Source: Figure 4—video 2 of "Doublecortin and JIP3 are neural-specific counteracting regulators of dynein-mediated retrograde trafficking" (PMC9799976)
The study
The authors ask whether the microtubule-binding protein DCX and the motor adaptor JIP3 affect dynein-driven transport in axons. They film fluorescent cargo in cultured mouse cortical neurons that have, lack or overexpress these proteins, and also study purified motor complexes.

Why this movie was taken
It is the JIP3-overexpression condition. Wild-type cortical neurons from newborn (P0) mice were transfected with TrkB-RFP, a neurotrophin receptor carried as cargo in axons, together with JIP3-GFP. One greyscale panel is shown; the signal should be TrkB-RFP, with no separate JIP3 channel. The methods give epifluorescence imaging at 37°C, one capture per 3 s; the analysis uses 180 s recordings and the proximal axon, about 100 µm from the cell body. The file has about 60 distinct frames, many repeated. No clock, scale bar or label is visible, and the direction of the cell body is not marked.

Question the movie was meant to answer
With extra JIP3 in a wild-type neuron, do TrkB spots move along the axon, and if so in which direction, how far and how fast?

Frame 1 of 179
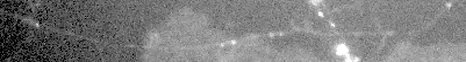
A cortical axon carries TrkB, the BDNF receptor, in membrane vesicles and endosomes along a microtubule track. Axonal microtubules mostly point their plus ends away from the cell body, so kinesins generally carry cargo outward, while dynein with dynactin carries it back, including signalling endosomes of activated TrkB. In other work, JIP3 recruits and activates both kinesin-1 and dynein-dynactin (PMC13499124), and it binds TrkB directly to support its outward transport (PMC5550851), so extra JIP3 could favour either direction or set the two motors against each other. This neuron is wild type and should still have DCX on its microtubules, so the test is whether surplus JIP3 changes how often, how far and which way TrkB carriers run.

At the start, TrkB-RFP is packed into a few discrete carriers along a thin, faintly labelled axon: two close pairs in its middle stretch, a single lone carrier far along toward one end, and another bright spot near the opposite end, with long, nearly empty stretches between. A second process crossing the axon holds larger, brighter accumulations, perhaps clustered endosomes or swellings; these should not be counted as this axon's cargo. The broad haze is probably out-of-focus cells. One frame cannot separate moving carriers from paused ones, and with the cell body's direction unmarked, later movement cannot be called retrograde or anterograde from the image alone.

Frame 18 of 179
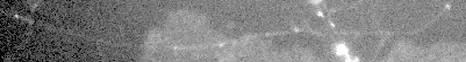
TrkB carriers in this axon are engaging motors independently: some run, one reverses and one stays docked. The two middle pairs break up. In one, a carrier holds its place while its partner passes it and continues toward the axon end holding the lone spot. The other pair separates in opposite directions. One member moves away from that end and then stalls; the other first heads toward it, pauses, then appears to turn back before becoming too faint to follow. The lone carrier sits still at first, then starts moving outward along its end.

Neighbouring carriers going opposite ways suggests that both kinesin and dynein are active here, so surplus JIP3 has not locked all cargo to one motor. The reversal probably reflects a switch between motors on one vesicle, although a swap of look-alike spots is possible. Accumulations in the crossing process stay put, supporting their exclusion. Which runs are retrograde remains unknown.

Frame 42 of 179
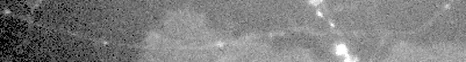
TrkB carriers now make runs broken by pauses, and the clear runs in this stretch mostly head toward the end holding the lone carrier. The leading carrier covers a short distance, barely creeps for about 12 s, then resumes and travels much farther the same way. Behind it, the carrier that had turned back probably reverses once more: after pausing where it started, it runs toward the lone carrier's end until its signal overlaps the docked carrier. Fusion and simple crowding would look alike. Its former partner, stalled on the far side, fades while another spot appears closer and settles near the same pause point; it may be that partner following, and the shared stopping place hints at a local obstacle, although identities are uncertain there.

Resuming in the same direction suggests that a pause need not mean a change of motor: the same team may detach, rebind or get past a roadblock. The lone carrier runs outward, stalls, then shifts slightly back, too little to call a reversal. The docked carrier and one at the opposite end stay put. If this shared direction is retrograde, it would fit JIP3-supported dynein transport, but polarity remains unmarked.

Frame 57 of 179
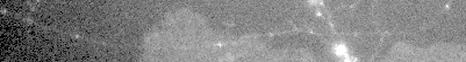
TrkB carriers in this axon are again travelling both ways, so the shared direction of the last interval was not a lasting bias. The leading carrier creeps for several captures, makes most of its advance toward the lone carrier's end in a single step between captures, then slows. Such a burst would fit a motor team that re-engages after being poorly coupled or held up by an obstacle. Meanwhile, near the suspected pause site, faint carriers shift the opposite way, and one reaches a point just short of the crossing process and halts. A dim spot then reappears near the pause site, either a returning carrier or another one, so the tracks there remain ambiguous.

The docked signal briefly resolves into two close spots before they overlap again, which favours crowding over fusion. The lone carrier only jitters after a small outward shift, and the carrier at the opposite end stays parked. Extra JIP3 is therefore still compatible with both motors working here, though polarity remains unknown.

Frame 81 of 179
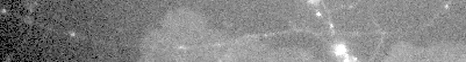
A bright TrkB carrier now breaks away from the overlapped pair, so the two had been crowded together rather than fused. It first shifts slightly back, away from the lone carrier's end, pauses, then passes its neighbour and runs toward that end in successive steps before halting for the last two captures. The signal left at the docking site is only about half as bright as the docked carrier was, although the opposite-end carrier has not dimmed, so the one that left could be either the newcomer or the originally docked cargo. A short backward move before a sustained run would fit opposing motors on one vesicle, with one team winning, or loose tethering before a motor engages. Because it gets past its neighbour, that cargo is not blocking the track.

The leading carrier creeps a little farther, then stalls and wavers; the lone carrier shuttles briefly outward and back. The dim spot near the suspected pause site moves back and forth with little net gain. The carrier near the crossing process moves closer to it, shifts back and forth and fades; a small signal then appears at the contact itself, possibly the same cargo or one in the other process. Extra JIP3 therefore coexists with both long runs and stalls here. If this run is retrograde, dynein would be driving it, but polarity is still unmarked.

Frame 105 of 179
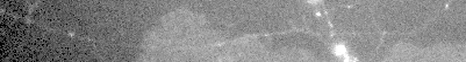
A TrkB carrier probably continues the run seen before, toward the lone carrier's end, then slows as it nears the stalled leading carrier. It stays faint for the first few captures while it creeps on, then covers about an eighth of the imaged axon within roughly 6 s and ends as a faint signal just behind the leader, which only jitters. A burst after slow progress would fit a motor team that re-engages. Slowing near a parked carrier could mean that the two share a hold-up there, such as a roadblock or microtubule end, or simply that motors detached; the faint stretches leave identity an inference.

The lone carrier has left the field at its end. A faint signal at that edge in the last captures may be cargo coming back in. At the opposite end, the carrier previously called parked makes one brief excursion outward and comes back, so it was not permanently anchored; opposing motors or a flexible tether would both fit. The docked carrier holds, the pause-site spot still shuttles without net gain, and the small signal at the crossing contact strengthens in place. Long runs and arrests still coexist, with polarity unmarked.

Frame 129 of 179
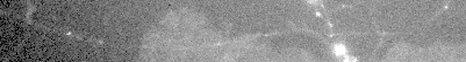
The follower TrkB carrier probably reverses instead of joining the stalled leader. It first creeps a little closer, then backs away over the following captures, hesitates, and ends clearly farther from the leader than it began. This fits a change in which motors are engaged, with the team that drove its long approach detaching or losing to the opposing one. JIP3 can link cargo to both kinesin-1 and dynein in other work, but nothing here shows that it caused the switch. The follower is dim, and a second faint signal appears between it and the leader, so another carrier could account for part of the track.

At the end where the lone carrier left, a faint signal steps inward over several captures and brightens where a thin side process meets the axon, then fades. Cargo is therefore probably entering from that end, against the direction of the earlier long runs, though whether it is the lone carrier returning is unknown. The leader wavers with only a slight shift toward that end, so it is loosely held rather than running. The docked carrier and the one at the opposite end stay put, and the pause-site spot still shuttles over a short range. A shared hold-up near the leader remains possible, but it did not trap the follower. Retrograde and anterograde still cannot be assigned.

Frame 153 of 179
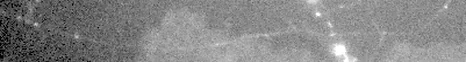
The stalled leading TrkB carrier now breaks free and runs toward the end where the lone carrier left, after about 80 s of near-standstill. It wavers at first, then leaves near frame 144 and advances at every capture, fastest just before frame 150. A second spot farther out near the side process is distinct from it: it appears there while the leader is still on its way, so it is probably cargo that came in from that end rather than a second released carrier.

The follower backs off slightly more, then probably reverses again and comes forward in even steps to the site the leader has just vacated. It does not run on: by the end it has begun to slip back. A fainter signal moves between them, so part of this track could belong to another carrier. The two set off at nearly the same time but only one keeps going, which fits a local obstacle that the leader cleared and the follower met, or motors re-engaging independently on each. The leader's stall was reversible, and the follower's retreat was only temporary. The docked and opposite-end carriers stay put, and the pause-site spot still shuttles. Surplus JIP3 is compatible with renewed long runs, but their polarity remains unmarked.

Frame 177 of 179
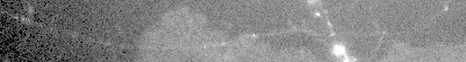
The TrkB carriers swap roles: those that had been waiting begin to move, while those that had set off lose momentum. The docked carrier, still for most of the movie, shifts toward the end where the lone carrier left, then stops again. The pause-site spot follows slightly later, advancing the same way in successive small steps before halting, its clearest sustained gain since its long shuttling began. The docked cargo was therefore held reversibly, perhaps by a weak tether or by motors that were bound but not productive. A dim signal settles behind it, possibly a separate carrier.

Farther along, the front cargo advances to the side process and halts, then wavers and slips slightly back among fainter spots from which it can no longer be separated. The trailing carrier, which had just reached the old stall site, backs away from it again, opposite to the front cargo, and fades among dim signals. Its approach did not commit it to a long run, and a second turn-round there favours a switch in engaged motors over simple detachment. The opposite-end carrier stays put.

With surplus JIP3, cargo here still alternates between runs, arrests and reversals. Without marked polarity or a control in this film, the movie alone cannot show that JIP3 favours dynein.

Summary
Axonal TrkB carriers can bind kinesins and dynein, so motion reflects which motors are engaged. Times assume 3 s captures, about 1 s per movie frame.

Two close pairs of carriers separate in the first 20 s, in opposite directions in one pair. By about 40 s the leading carrier runs far toward the lone carrier's end. It continues in bursts, reaches its stall site near 60 s and stays there until about 141 s. From about 65 s a second carrier leaves the docking site, passes its neighbour and runs the same way. It nears the leader by about 100 s, then probably backs off by 130 s. The lone carrier leaves the field by about 84 s, and a faint signal enters from that end between about 100 and 123 s. Near 144 s the leader runs on, while the follower probably moves up to the vacated site and then backs away again. By 177 s the docked and pause-site carriers have shifted toward the lone carrier's end. The opposite-end carrier makes one brief excursion. Faint or overlapping signals make some identities uncertain.

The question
Partly answered. With extra JIP3, some TrkB carriers move while others stay docked. The clearest long runs share one direction: the leader covers about a third of the imaged axon in its first 60 s, pause included, and the second carrier a little under a third in about 36 s (63 to 99). The fastest steps are about 6% of the imaged axon per 3 s capture. Opposite movements appear by frame 18 and, probably, between 105 and 129 and after 153. The leader then barely moves for 80 s, so averages mix bursts and stalls. Without a scale bar, I cannot give micrometres or speed. The cell body is unmarked, so retrograde and anterograde remain unassigned. This matters because JIP3 activates both motors (PMC13499124) and binds TrkB to support outward transport (PMC5550851).

One axon cannot show that JIP3 changed transport. In the study's wild-type TrkB movie without extra JIP3, bright carriers also make long runs broken by stalls, mostly one way; in its movie of a Dcx-null neuron with JIP3 knocked down, most carriers stay parked. Runs and stalls are therefore not peculiar to added JIP3, and reversals need no special regulator: vesicles with only purified dynein complexes and kinesin-3 run, pause and reverse (PMC10662051).

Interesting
1. One place along the axon stops carriers repeatedly. The leader halts there for about 80 s, the follower turns back short of it, and after the leader leaves, the follower probably reaches it and turns back again (frames 60–177). A local obstacle, such as a microtubule end or MAP-rich patch, could do this; synaptic vesicle precursors are known to pause at microtubule ends (PMC7873188). Confidence is low to moderate, because motors could disengage independently. Test: co-image microtubule ends and DCX, and ask whether pause sites recur more often than randomised tracks predict.

2. The docked carrier lets the leader pass in the first 10 s, and cargo left at the docking site moves itself near 160 s. It may be weakly tethered or carry unproductive motors, while the passing cargo uses another microtubule. When the overlapped pair parts near 65 s, the remaining signal is about half as bright as before, so the two may have swapped places. Confidence is high for the passing, low for the mechanism. Test: two-colour imaging of TrkB with dynactin, kinesin-1 or syntaphilin, and faster super-resolution tracking.

3. A small signal appears where the axon meets the crossing process at about frame 78, brightens until about 114 and stays to the end. A faint carrier had been moving near that contact just before, so it could be cargo arrested there, or a vesicle in the other process. Confidence is low. Test: label the two neurons differently and image TrkB with actin and synaptic markers.

